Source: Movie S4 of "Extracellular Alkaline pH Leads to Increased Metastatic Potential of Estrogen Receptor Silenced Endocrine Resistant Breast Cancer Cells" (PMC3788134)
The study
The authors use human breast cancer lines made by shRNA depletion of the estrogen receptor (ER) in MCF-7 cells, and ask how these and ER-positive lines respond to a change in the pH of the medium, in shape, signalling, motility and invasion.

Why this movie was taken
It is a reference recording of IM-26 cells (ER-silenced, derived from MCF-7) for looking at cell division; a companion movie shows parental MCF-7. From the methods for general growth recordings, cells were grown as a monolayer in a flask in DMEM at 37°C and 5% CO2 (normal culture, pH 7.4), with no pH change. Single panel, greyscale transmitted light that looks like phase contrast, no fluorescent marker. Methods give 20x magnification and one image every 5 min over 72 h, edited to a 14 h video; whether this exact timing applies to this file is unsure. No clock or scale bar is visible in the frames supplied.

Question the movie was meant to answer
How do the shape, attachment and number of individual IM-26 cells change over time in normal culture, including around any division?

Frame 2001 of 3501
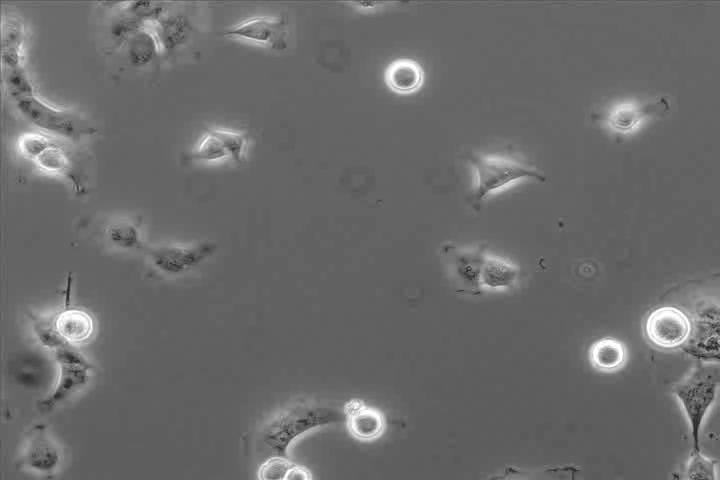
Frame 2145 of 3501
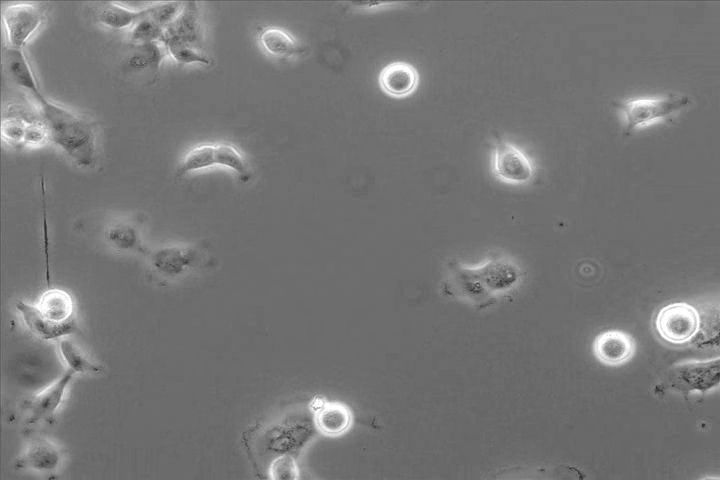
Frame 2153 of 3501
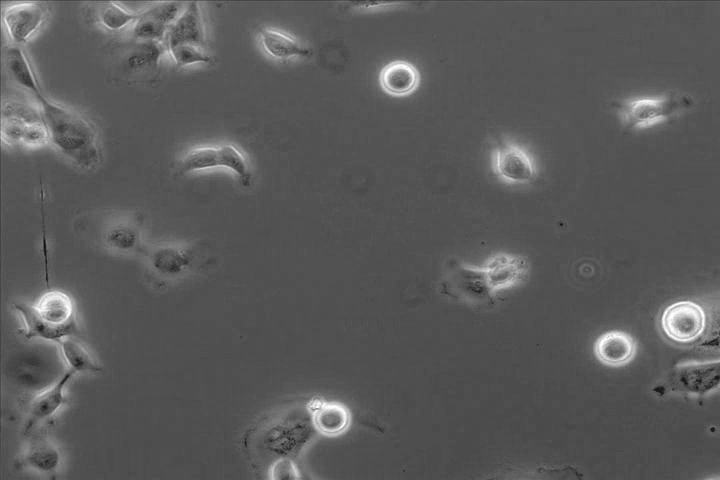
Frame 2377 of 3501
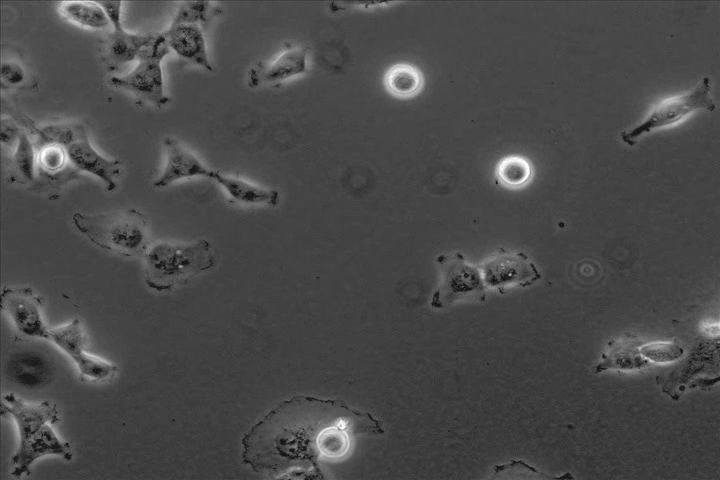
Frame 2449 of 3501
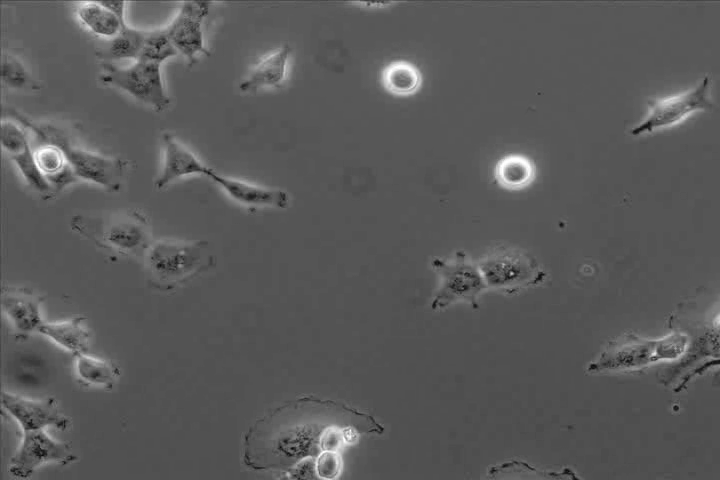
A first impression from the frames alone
A rounded cell, probably in mitosis, is transported along a straight tether. The sphere leaves its flat neighbours and moves up the path of the line while staying smooth and round. Other isolated spheres hardly move, so flow or stage drift is unlikely. It then apparently divides on arrival. Rounded mitotic cells are normally held in place by retraction fibres, so travel over about six diameters is unexpected. Inference: the line shortens under actomyosin tension and reels in a weakly attached cell, which could return a loosened cell to its group. The path overlaps the suspected time skip at 2209 to 2245, so speed cannot be trusted. The first displacement (2145 to 2198) comes before the skip, so direction can.

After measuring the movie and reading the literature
Round cell reeled along a thread to neighbours
In one culture of ER-silenced breast cancer cells, one rounded, possibly dividing cell let go of its neighbours and slid almost four cell widths along the line of a thin, shortening thread to another group; two other threads followed in the same movie did not carry a cell.

The tests that would settle the cause (cutting the thread, blocking ROCK or myosin II, actin and H2B labels, a sound clock) cannot be run on this file. What follows is one event, 1 of 42 tracked round cells and 1 of 3 threads followed.

A rounded IM-26 cell at lower left moves along the line of a thread. At frames 1357-1675 a flat cell moves up from a small cluster and leaves a long process, which becomes a straight line ending on a cell round since about 1741. Its upper stretch is invisible at about 2005-2029; a dark part then grows up to the upper group by about 2041. That this is one continuous thread is inferred.

The sphere is still from 2149 to 2173, then leaves. Its centre moves from y=306 to y=158 by 2215, about 149 px or 3.8 diameters. A line fitted earlier predicts x of 41-43 and 38-42 at two later heights; the sphere passes at 43.4 and 39.9. Against this, it first sat 3-7 px to one side, and fits during travel, on a short blurred line, leave it 9-12 px off. The thread is seen only ahead of it and shortens. Two isolated spheres stay within 2-4 px, though spheres touching cells drift 9-20 px. The picture shifts at most 0.4 px up to 2209. The event gives 146 px in 42 frames against 50 px or less for the other 41 tracks. About 56 px precede the suspected skip; direction is safe, speed is not.

Pulling by the thread is the best reading (0.7), active or elastic about equally; a leashed drifting cell is not excluded. A bright spot on the upper thread stayed put while a lower one moved with the sphere, against early hauling-in at the upper end unless the spots are focus effects. Two other threads carried no cell. Mitosis is possible only: two round cells were already at the destination, and the small sphere there stayed round until about 3193.

Three other movies, in sampled sheets, show no case; only S3 is comparable and its search was weak. The source passages read and Fig 1 do not report it. The nearest paper opened, PMC9030013, has stretched nanotubes break and the remnant recoil like elastic. What is left as new is that, once, a whole round cell went with the shortening thread.

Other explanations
(1) Passive elastic recoil of a stretched thread, 0.35. For: sudden start after a long still period. Not separable from active contraction in phase contrast; the apparent speeding-up near the end overlaps the skip. 
(2) Active shortening, or absorption of the thread into the sphere, 0.35. For: a dark part grew along the thread earlier; upper spot still, lower spot moving with the sphere. Against: no label or inhibitor; spots may be focus effects. 
(3) A loose sphere drifting in the medium, only leashed by the thread, 0.18. For: it looks detached; it had crept about 35 px before; other spheres touching cells drifted 9-20 px. Against: two isolated spheres within 2-4 px; path close to the earlier line. But the two still spheres may be better attached, so this is not excluded. 
(4) Crawling along the fibre by itself, 0.09. Against: smooth round outline with no protrusion seen. 
(5) Stage shift or editing artefact, 0.03. Against: shift <=0.4 px to 2209 and fixed neighbours; the last step touches the suspected skip.

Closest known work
Nearest opened: PMC9030013 (passages read). Nanotubes between cells on fibres form as cells move apart, stretch, thin and break; the remnant retracts to a parent cell like an overstretched elastic band. Same: a thread made by cells moving apart, which retracts. Left as new: here, in one case, a whole round cell moved along with the shortening thread. 
PMC7614879 (passages read): Ras-driven contractility severs mitotic retraction fibres, a loss of attachment to the substrate; cell displacement is increased at mitotic exit. Differs: no transport to other cells in the passages read. 
PMC10165398 (passages read): rounding cells leave retraction fibres; tips stay fixed in mitosis but slip after Accutase. Differs: no carried cell. 
Not opened, search result openings only: PMC10104879 (mitotic cells reduce matrix adhesion and strengthen adhesion to neighbours); PMC8832490 and PMC13578904 (actin forces in membrane nanotubes, the second independent of myosin II).

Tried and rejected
Stage drift rejected (shift <=0.4 px to 2209). General flow not supported by two isolated spheres, but not excluded. The trackers lost the sphere at 2209-2215 because the step exceeded the search radius; refined from hand starts. Six diameters corrected to 3.8; onset 2145 corrected to 2173. Proving division on arrival failed (two round cells already there). Thread spots as material marks: ambiguous. Line fits at 2185-2197 and 2209 not used as evidence for the path; the first three go against it if taken at face value. Real speed not given: nominal 72 h over 3501 frames is about 1.2 min per frame, unverified, and the skip makes it unsafe. S3 automatic search too weak to count.

